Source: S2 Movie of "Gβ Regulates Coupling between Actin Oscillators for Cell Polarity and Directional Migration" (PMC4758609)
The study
The authors use rapamycin to pull the G protein subunit Gβ quickly away from the plasma membrane of Dictyostelium cells, onto an anchor on the endoplasmic reticulum, and study what this does to actin and cell movement.

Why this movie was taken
It compares cells in one field of view during electrotaxis (movement in an electric field). Strain HO547 is Gβ-null, with FRB-RFP-Gβ and an FKBP anchor added back; expression varies from cell to cell. All are vegetative cells in rapamycin. The opening frame overlays fluorescence (red Gβ, green anchor) and carries a 50 µm scale bar; later frames are transmitted light (DIC). Track and number colours give the class, not the fluorescence: red (2:x) has Gβ but no anchor, functionally wild-type; green (3:x) has neither, Gβ-null; yellow (1:x) has both, Gβ sequestered. The field is about 10 V/cm; the top arrow runs from + (left) to - (right). One frame per 30 s; the printed clock ends at 30:00 (min:s).

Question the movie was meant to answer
How do cells of the three classes move in the electric field, in direction, path and distance?

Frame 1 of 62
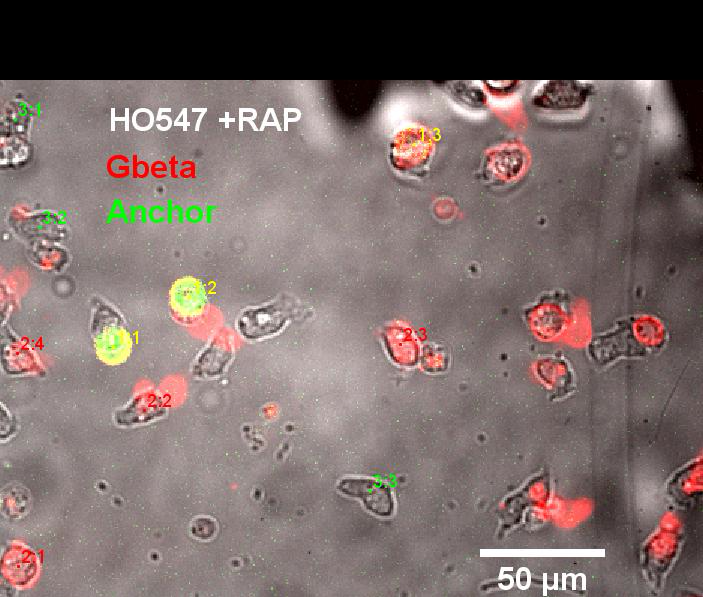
These vegetative Dictyostelium amoebae crawl by extending actin-rich protrusions, with myosin II helping to retract the rear. Gβ, held at the plasma membrane in a complex with Gγ, carries signals from G-protein-coupled receptors to Ras, PI3K and the actin machinery. In earlier work, Dictyostelium cells in an electric field crawled mainly toward the cathode, and Gβ-null cells kept some of this response, so the field probably also acts through routes that bypass the receptors. Here rapamycin links FRB-Gβ to the FKBP anchor on the ER. Uneven expression puts all three classes in one field, which tests whether sequestering Gβ mimics losing it, or does something different to polarity and persistence.

At the start, 1:1 and 1:2 carry strong Gβ and anchor signal, while 1:3 shows much less anchor. The 2:x cells show Gβ alone, and 3:1 to 3:3 have little or no signal of their own. Some untracked cells have a Gβ rim, consistent with membrane-bound protein, but in several places fluorescence and cell outline do not coincide, probably because cells moved between exposures, so the overlay identifies class better than Gβ location. Rounded and elongated cells, such as the bent 3:3, point in various directions. No field arrow is shown yet, and one frame cannot reveal migration.

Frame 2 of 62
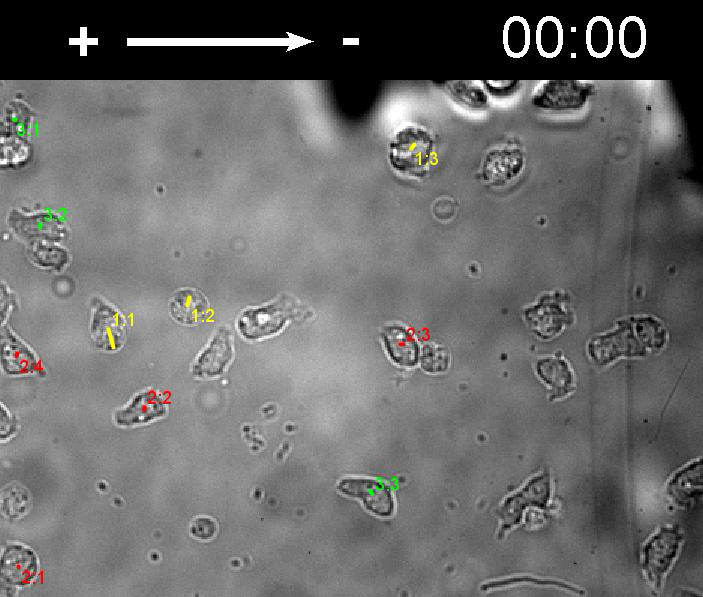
The field arrow is already shown at 00:00, so the field is probably on from this first timed frame, but no response can be read yet and the movie offers no field-free baseline. Every amoeba has the same outline and position as in the transmitted-light layer of the opening overlay, so the apparent change is mainly the loss of the fluorescence.

Cells 1:1 and 1:2 already carry short track segments because their fluorescence was offset from their bodies, by roughly 8 µm for 1:1. This supports the earlier suggestion that they moved between exposures, but it should not be read as a response to the field.

Polarity is not aligned with the cathode in any class. Gβ-sequestered 1:2 is round and smooth, while 1:1 of the same class is tapered; Gβ-bearing 2:2 and Gβ-null 3:3 are both elongated. Losing or sequestering Gβ therefore does not by itself dictate a single starting shape here. Actin protrusions and contractile rears are probably still set by each cell's own internal dynamics, and shape alone cannot predict who will migrate.

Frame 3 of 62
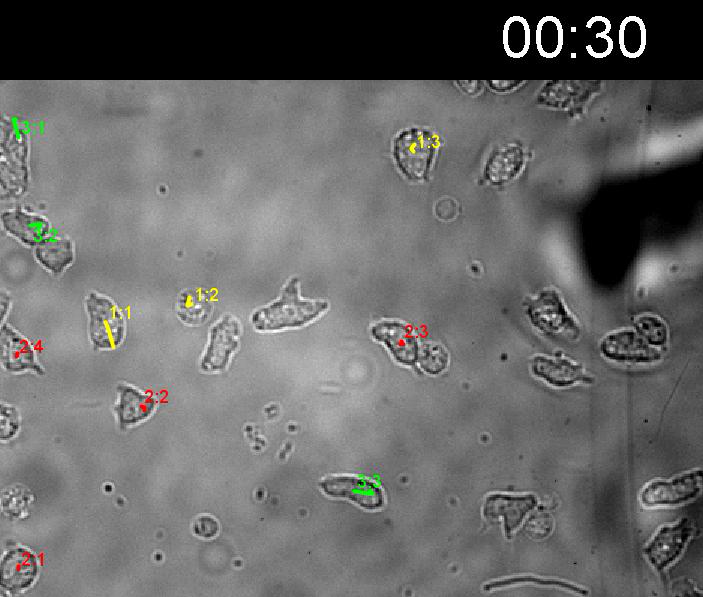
The amoebae are remodelling protrusions and rears without a shared direction, so 30 s of movie shows motility but no electrotaxis yet. Gβ-null 3:3 moves most clearly along the field axis, but toward the anode: its anode-side end advances while its opposite end draws in, shifting the body by very roughly 5 µm. Gβ-bearing 2:3 extends a lobe the same way while still touching its neighbour, and 2:2 shortens into a triangle as its cathode-side end withdraws. Gβ-null 3:1 stretches across the field axis.

Among Gβ-sequestered cells, 1:2 stays round and 1:3 becomes tapered, both with little displacement; 1:1 also shifts little. That could reflect a weak or unstable front, but one interval cannot separate it from a pause.

Actin polymerisation probably drives the new lobes, with actomyosin helping to withdraw the rears. The anodeward moves may be leftover polarity, not yet reoriented by the field. 3:3 shows that Gβ is not required for basic crawling.

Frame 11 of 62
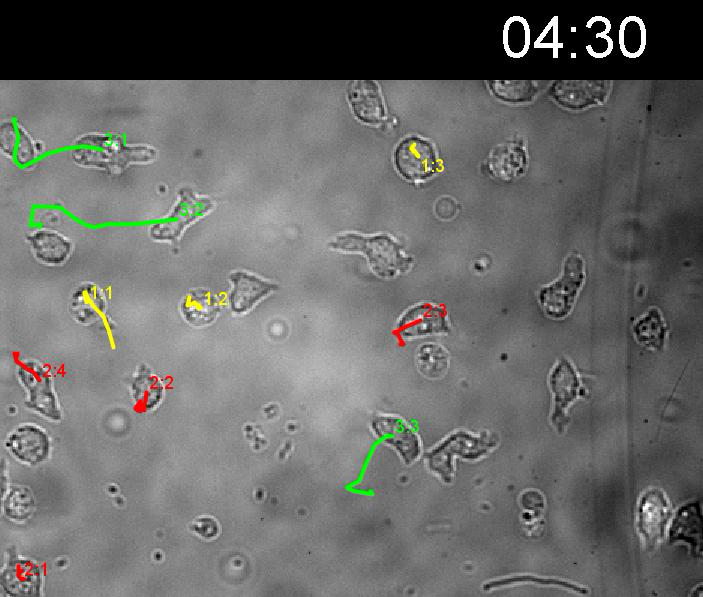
The Gβ-null amoebae have turned toward the cathode, which suggests that cells can orient in this field without Gβ, as reported elsewhere (PMC6679393), although three cells without a field-free control cannot prove it. Cells 3:1 and 3:2 first drift across the field axis, then turn between about 01:00 and 02:00 and run cathodeward. 3:2 covers roughly 55 µm, a little over half of it after 03:00, and 3:1 roughly 35 µm. 3:3 abandons its anodeward course, stretches across the axis and bends cathodeward by 04:00, supporting the leftover-polarity idea. These lags probably reflect the time needed to rebuild an actin-rich front and contractile rear.

Gβ-bearing cells are slower and less uniform so far: 2:3 and 2:4 gain roughly 10 µm cathodeward, while 2:1 and 2:2 barely travel.

With Gβ sequestered, 1:2 remains round, 1:3 loses its taper, and 1:1 crawls obliquely anodeward before rounding up around 04:00. Sequestration so far therefore looks different from Gβ loss. Relocated Gβ might weaken stable fronts through an ER-located activity or by capturing partners, but so few cells could also differ in health or adhesion.

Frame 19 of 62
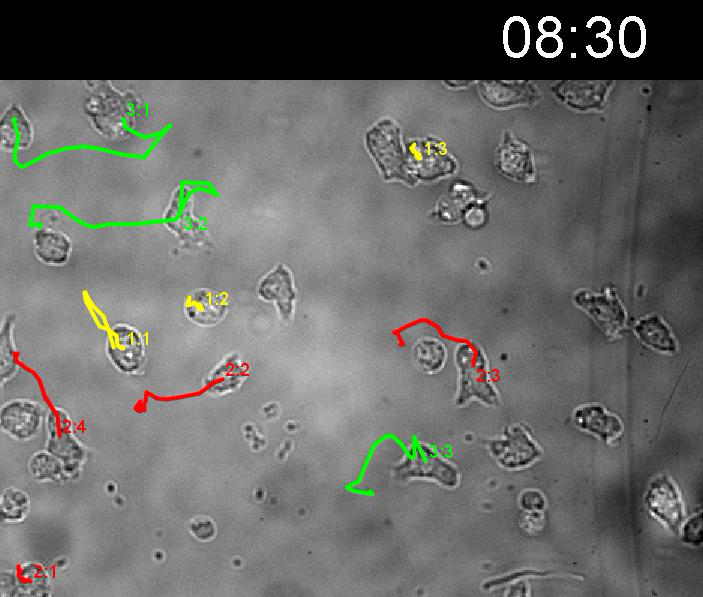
The Gβ-bearing amoebae are starting to gain ground cathodeward, while two Gβ-null cells turn back. The field arrow blinks on whole minutes and has done so since 00:00, so these reversals come while the field is marked as on and probably reflect loose steering rather than loss of the cue.

Cell 2:2 elongates and runs roughly 30 µm cathodeward, mostly after 06:30. In other work cathodal bias builds up over about the first ten minutes of field (PMC6679393), so this delay could be a slow response, or simply the time taken to rebuild an actin front. 2:3 leaves its round neighbour cathodeward, then veers across the axis; 2:4 moves mostly across it, and 2:1 stays put. Gβ-null 3:1 and 3:2 advance, then reverse after about 07:00, whereas 3:3 zigzags with a cathodeward gain of roughly 13 µm, so they crawl actively but without steady direction.

Gβ-sequestered 1:1 nearly retraces its path, so it can still move but ends near its start. 1:2 remains round and stationary; 1:3 becomes angular beside a neighbour without travelling. Fronts that fail to persist remain a plausible explanation.

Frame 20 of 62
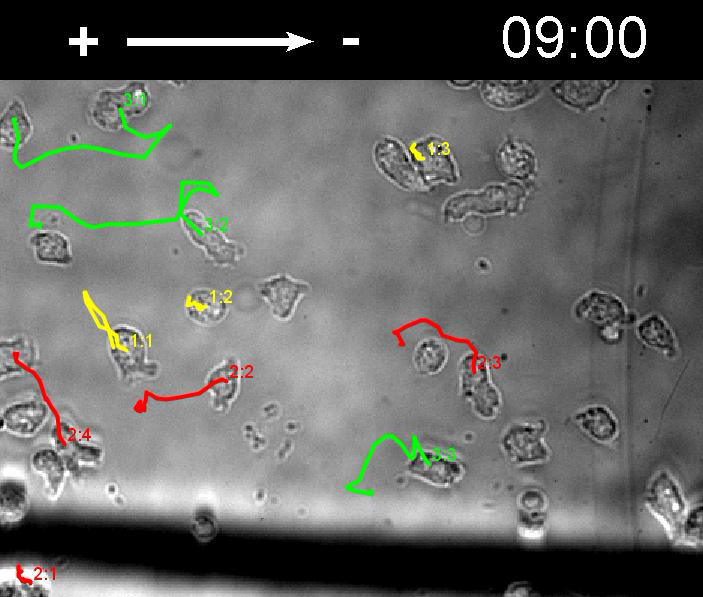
The amoebae are mainly swapping protrusions in this 30 s, and only Gβ-null 3:2 clearly travels. It becomes a slender cell reaching obliquely cathodeward and its rear follows, so the whole body shifts roughly 10 µm, undoing part of its earlier reversal. 3:3 draws in its anode-side end with little net advance.

Gβ-sequestered 1:1 pushes out a blunt cathode-side lobe while its body barely moves, so it can still make protrusions, probably by local actin polymerisation; 1:2 stays round. Among Gβ-bearing cells, 2:3 merges its forked end into one lobe across the axis, and 2:2 turns across the axis without advancing.

These lobes could be steps in reorientation or ordinary pseudopod turnover, and one interval cannot tell them apart. A dark shadow near 2:1 makes its shape unreliable.

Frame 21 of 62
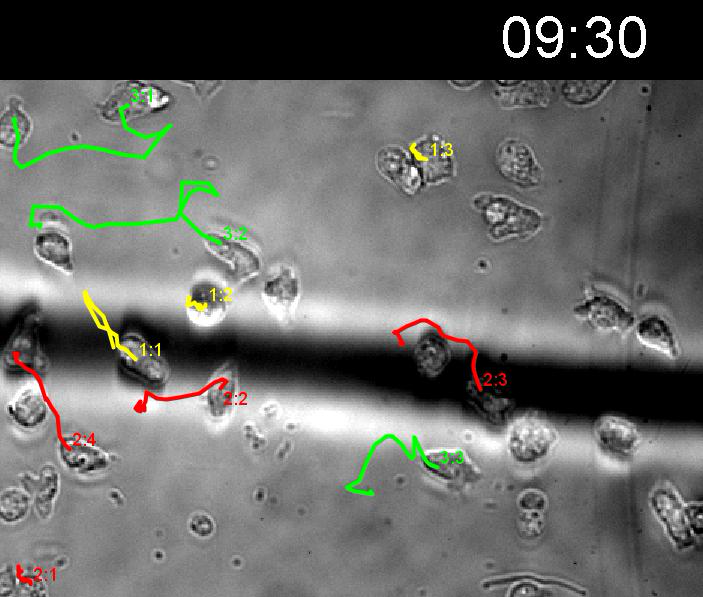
Several amoebae of different classes now gain a little ground toward the cathode, though mostly obliquely, so this is at most a hint of electrotaxis. Gβ-null 3:2 follows the slender front it extended at 09:00, moving roughly 8–10 µm and curving as it goes; 3:3 advances less, and 3:1, at the edge of the field of view, stretches along the field axis. Gβ-sequestered 1:1 replaces its blunt lobe with a smooth oval outline and shifts slightly in that direction, so this protrusion may have been converted into movement, while 1:2 and 1:3 stay put. Gβ-bearing 2:4 resolves its forked end into one cathode-pointing taper, and 2:3 and 2:2 move mainly across the axis. In 2:4, one front probably outcompetes the other for actin-building activity.

A passing shadow makes the outlines of 1:1 and 2:3 less certain.

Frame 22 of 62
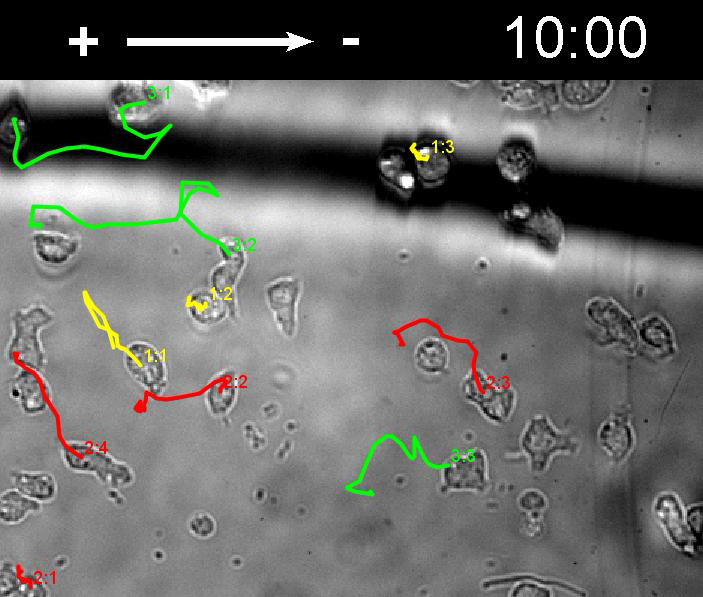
The amoebae are reshaping quickly, but only some convert this into cathodeward progress. Gβ-bearing 2:4 stretches along the field axis: its cathode-side end advances at least 5 µm while its rear barely moves, so retraction lags protrusion. This builds on the single taper formed at 09:30. 2:3 gains little ground and 2:2 stays put.

Gβ-null 3:2 folds into an S, one lobe now against 1:2, so its leading region is not holding a straight course. 3:3 changes from elongated to four-cornered, probably by extending competing actin-rich edges, yet still advances roughly 5–7 µm cathodeward. 3:1 is slipping out of the field of view under a shadow, so its shape and travel cannot be judged.

Among Gβ-sequestered cells, 1:1 creeps obliquely cathodeward, 1:2 remains round and immobile despite the contact, and 1:3 loses its angular outline without travelling, though a shadow crosses it. This fits short-lived or weak fronts, without excluding poor health.

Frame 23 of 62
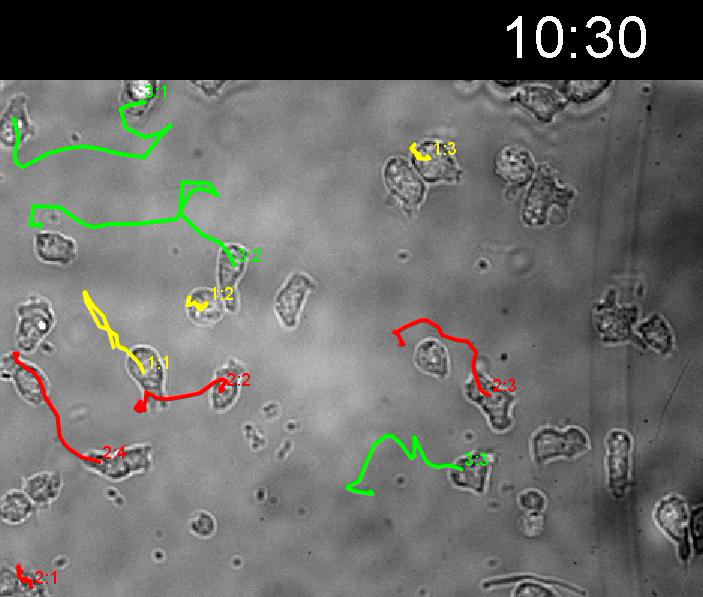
Gβ-bearing 2:4 completes a protrusion–retraction step. Its anode-side rear, which lagged while the front stretched, now draws in by roughly 8 µm while its blunt cathode-side front gains about 7 more, so the whole body shifts cathodeward. Actin at the front and actomyosin at the rear are probably taking turns, then acting together. 2:3 advances slightly, obliquely across the axis, whereas 2:1 and 2:2 gain almost nothing, so the class is still uneven.

Gβ-null 3:3 resolves its four corners into a narrower wedge while moving about 3 µm cathodeward, consistent with some competing edges being withdrawn. 3:2 straightens its S alongside 1:2, moving mainly across the field.

Gβ-sequestered 1:1 becomes teardrop-shaped but creeps only about 2 µm, mostly across the axis, and 1:2 stays round. 1:3 shows a cathode-side corner now that the shadow has passed, so its earlier loss of angularity was probably transient or obscured. It can change shape, but not yet travel.

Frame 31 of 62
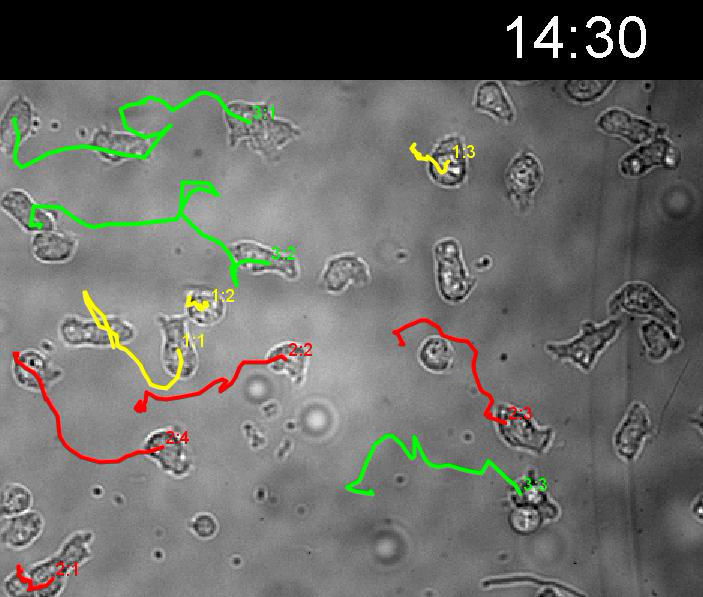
The amoebae now show a clearer cathodeward bias, strongest among Gβ-null and Gβ-bearing cells. Gβ-null 3:1 gains roughly 45 µm, partly hidden as it skirts the edge of the field of view, and returns broad and many-lobed. 3:2 is held up beside 1:2, then extends along the field axis and moves off only around 14:00–14:30. 3:3 touches 2:3, separates, and by 14:00 overlaps two small round cells, which it may be clinging to or trying to engulf. Gβ-bearing 2:2 and 2:4 advance roughly 25 and 20 µm, 2:1 finally elongates, and 2:3 drifts obliquely.

Gβ-sequestered 1:1 creeps cathodeward, then swings across the field after 13:00; 1:2 stays put. 1:3 drifts only a few micrometres and rounds up as its neighbour crawls away, so contact alone does not explain its poor travel. Sequestration probably impairs front persistence more than Gβ loss does.

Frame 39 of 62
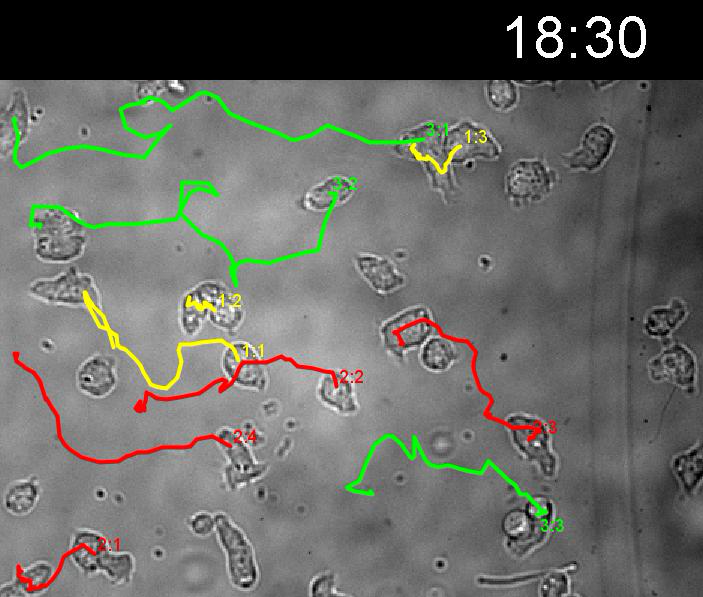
The Gβ-null and Gβ-bearing amoebae keep gaining ground cathodeward, so membrane Gβ does not seem essential for this bias, although among the Gβ-null cells that rests largely on 3:1. Gβ-null 3:1 goes furthest, roughly 65–70 µm, fastest after 16:00, and runs into 1:3 by about 18:00. 3:2 advances, then turns across the field at about 16:00, so its steering is loose. 3:3 travels only a few micrometres with the round bodies still distinct beside it, so engulfment remains unproven and they may be slowing it. Among Gβ-bearing cells, 2:1, 2:2 and 2:4 gain roughly 15–30 µm, while 2:3 stalls after 16:00 and re-extends across the axis.

Gβ-sequestered 1:1 now moves roughly 25 µm cathodeward, mostly before 17:00 and beside a neighbour, so sequestration does not abolish directional movement or always prevent a front from persisting. 1:3 loses its round shape by 16:30, before 3:1 arrives, and spreads cathodeward with little travel; 1:2 stays put even when a neighbour presses against it. Sequestration probably limits how often protrusions, still presumably actin-driven, become whole-cell movement.

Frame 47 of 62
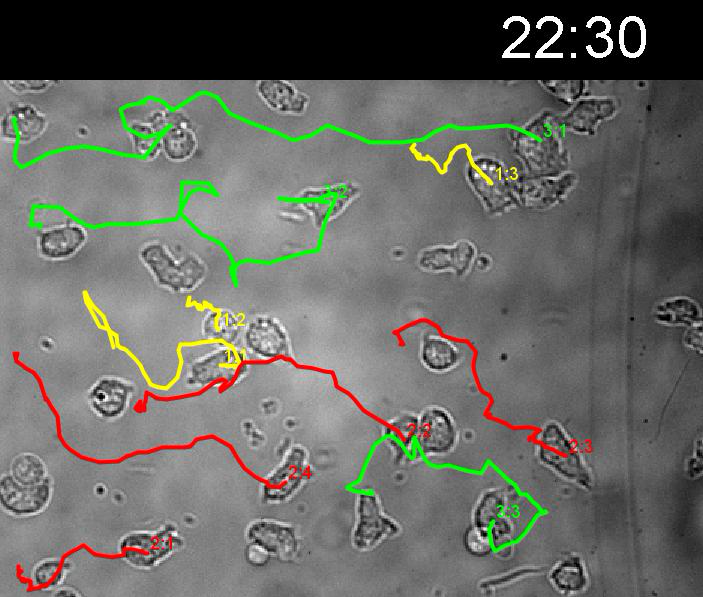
The Gβ-bearing amoebae now show the most uniform cathodeward movement. Cells 2:1, 2:2 and 2:4 each gain roughly 20–25 µm, and 2:2 keeps an oblique front until it meets a neighbour around 22:00; 2:3 stalls until about 21:00, then stretches and follows. Membrane Gβ may help steady an actin-rich front once the field has biased it.

Gβ-null 3:1 adds roughly 45 µm, over half of it after 20:30 once past 1:3, but 3:2 runs anodeward until about 20:30 and doubles back, and 3:3 loops anodeward with a round body still beside it. Cells without Gβ are therefore fast but loosely steered.

Gβ-sequestered 1:3 finally travels, roughly 20 µm obliquely, as much across the field as cathodeward, whereas 1:1 stays round and then extends slightly anodeward. 1:2 shifts a few micrometres across the field while a neighbour presses on it, so that may be passive. Low productive motility still fits sequestration best.

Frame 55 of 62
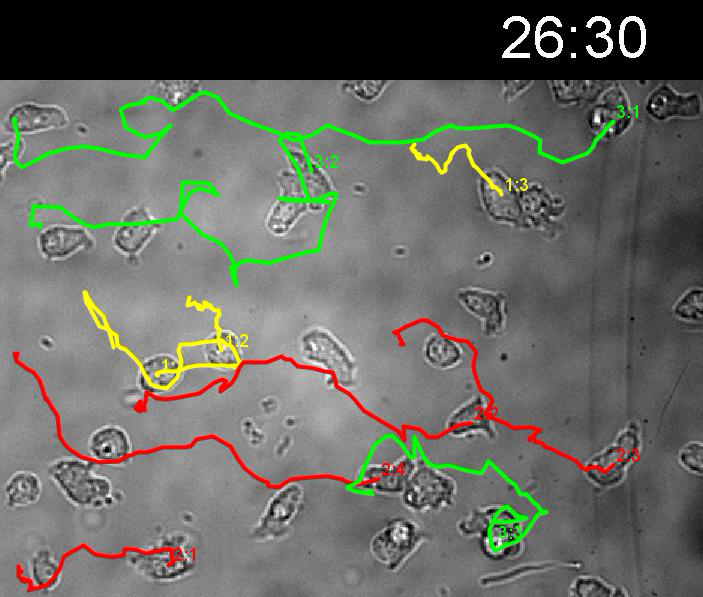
The Gβ-bearing amoebae hold their cathodeward bias, while cells without membrane Gβ move variably. Cell 2:4 gains roughly 40 µm while passing neighbours, 2:2 frees itself from its neighbour by about 24:00 and then runs roughly 20 µm, and 2:3 gains roughly 25 µm. 2:1 reshapes often and gains less.

Gβ-null 3:1 adds roughly 20 µm cathodeward, but 3:2 runs across the field until about 25:00 and turns back, so it crawls without steady steering. 3:3 loops in place; the round body beside it overlaps its outline by 26:00. That could be engulfment, or one lying over the other, and handling it may be what holds the cell.

Gβ-sequestered 1:1 runs nearly 20 µm anodeward, mostly before 24:30, then rounds up, losing much of its earlier gain. "Low productive motility" was therefore too simple for this class, because 1:1 can crawl but probably does not keep a cathode-facing actin front. 1:2 and 1:3 shift only a few micrometres, both touching neighbours for much of the time.

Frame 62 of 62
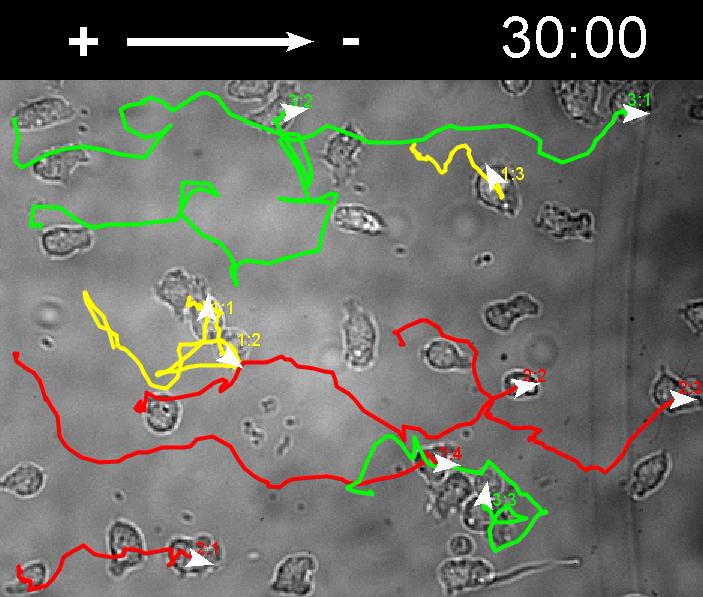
The Gβ-bearing amoebae finish as the most consistent cathodeward movers. 2:3 stretches across the field, then swings cathodeward, gaining roughly 20 µm. 2:2 and 2:4 gain somewhat less, and 2:1 roughly 10 µm. Membrane Gβ probably helps hold a biased actin front.

Gβ-null 3:1 slows, gaining only about 10 µm. 3:2 meets a neighbour coming the other way, overlaps it, and appears back across the field by 28:30; this fast jump could be a track swap, with the real 3:2 being the cell that carries on. 3:3 stays with bright round bodies, engulfment unproven. All three Gβ-null cells still end nearer the cathode than they began, whichever cell is 3:2, so Gβ loss loosens steering more than it abolishes bias.

Gβ-sequestered 1:1 crawls back cathodeward until it meets 1:2, then turns across the field, so its anodeward run was a temporary loss of direction. 1:3 stays put after its neighbour separates by 28:00, so contact was not its main restraint. This class ends with the shortest net travel, consistent with ER-held Gβ hindering movement beyond simple Gβ loss, although three cells cannot prove that.

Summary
Dictyostelium amoebae crawl by coupling new fronts, presumably built by actin, to rear retraction, probably by myosin II. Gβγ at the plasma membrane helps relay signals to this machinery; rapamycin ties Gβ to the ER where anchor is present. The field arrow is shown from 00:00 and blinks on whole minutes, so the field is probably on throughout and there is no field-free baseline. Polarity was mixed at first; by 04:30 Gβ-null 3:1 and 3:2 had already run roughly 35 and 55 µm cathodeward.

Gβ-bearing cells adopted cathodeward courses at different times: 2:2 after about 06:30, 2:4 by 10:00, 2:1 by about 14:00. 2:3 stalled around 16:00–21:00 and moved on. At 10:00–10:30, 2:4 extended its front before its rear followed. Gβ-null cells were mobile but erratic: 3:1 crossed most of the field, 3:2 reversed repeatedly, and 3:3 looped beside round bodies. Gβ-sequestered 1:2 was mostly stationary and 1:3 moved mainly in one spell after 18:30, while 1:1 reversed course around 22:00–24:30 and later returned.

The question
The movie answers partly. Comparing 00:00 with 30:00, Gβ-bearing cells moved most consistently cathodeward, netting roughly 70–170 µm; for 2:2 and 2:4 the net was over 80% of the path. Gβ-null cells also ended cathodeward, but wandered and varied widely: about 245 µm for 3:1, 100 µm for 3:2 (about 130 if its track was swapped) and 45 µm for 3:3, whose path was at least four times longer. Sequestered cells ended only about 25–40 µm from their starts, yet 1:1 travelled at least 180 µm along a reversing path. The class trend supports sequestration hindering net movement beyond Gβ loss, but 3:3 nearly overlaps that class. Frames 11, 23, 39 and 62 show this best. Three or four cells per class, contacts and the missing field-free baseline limit certainty.

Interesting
1. Gβ-null 3:1 and 3:2 ran cathodeward within 04:30, before most Gβ-bearing cells moved off. In other work Gβ-null cells keep their electrotactic directionality but fail to speed up as wild-type cells do (PMC6679393), and vegetative cells orient poorly without factors from starving cells (PMC7500600). The early runs could be a true response, chance persistence or fluid shear; debris shifts under 3 µm in 30 minutes, excluding stage drift. I am confident of the runs, not the cause. Test with no-field, reversed-field and measured-flow controls.

2. Sequestered 1:1 nearly retraced its path early and reversed again later, whereas 1:2, also strongly anchor-positive, barely crawled. Anchor level alone may not set motility; the Gβ-to-anchor ratio, adhesion or health may matter. Confidence is moderate for the difference, low for the explanation. Test by quantifying both proteins, adhesion and F-actin in many cells, before and after rapamycin, with anchor-only controls.

3. Gβ-null 3:3 remained beside round bodies from about 14:00. Attempted engulfment or adhesion may hold it back. The association is clear, uptake is not. Test with labelled bodies, confocal imaging and an actin reporter, comparing movement with and without contact.

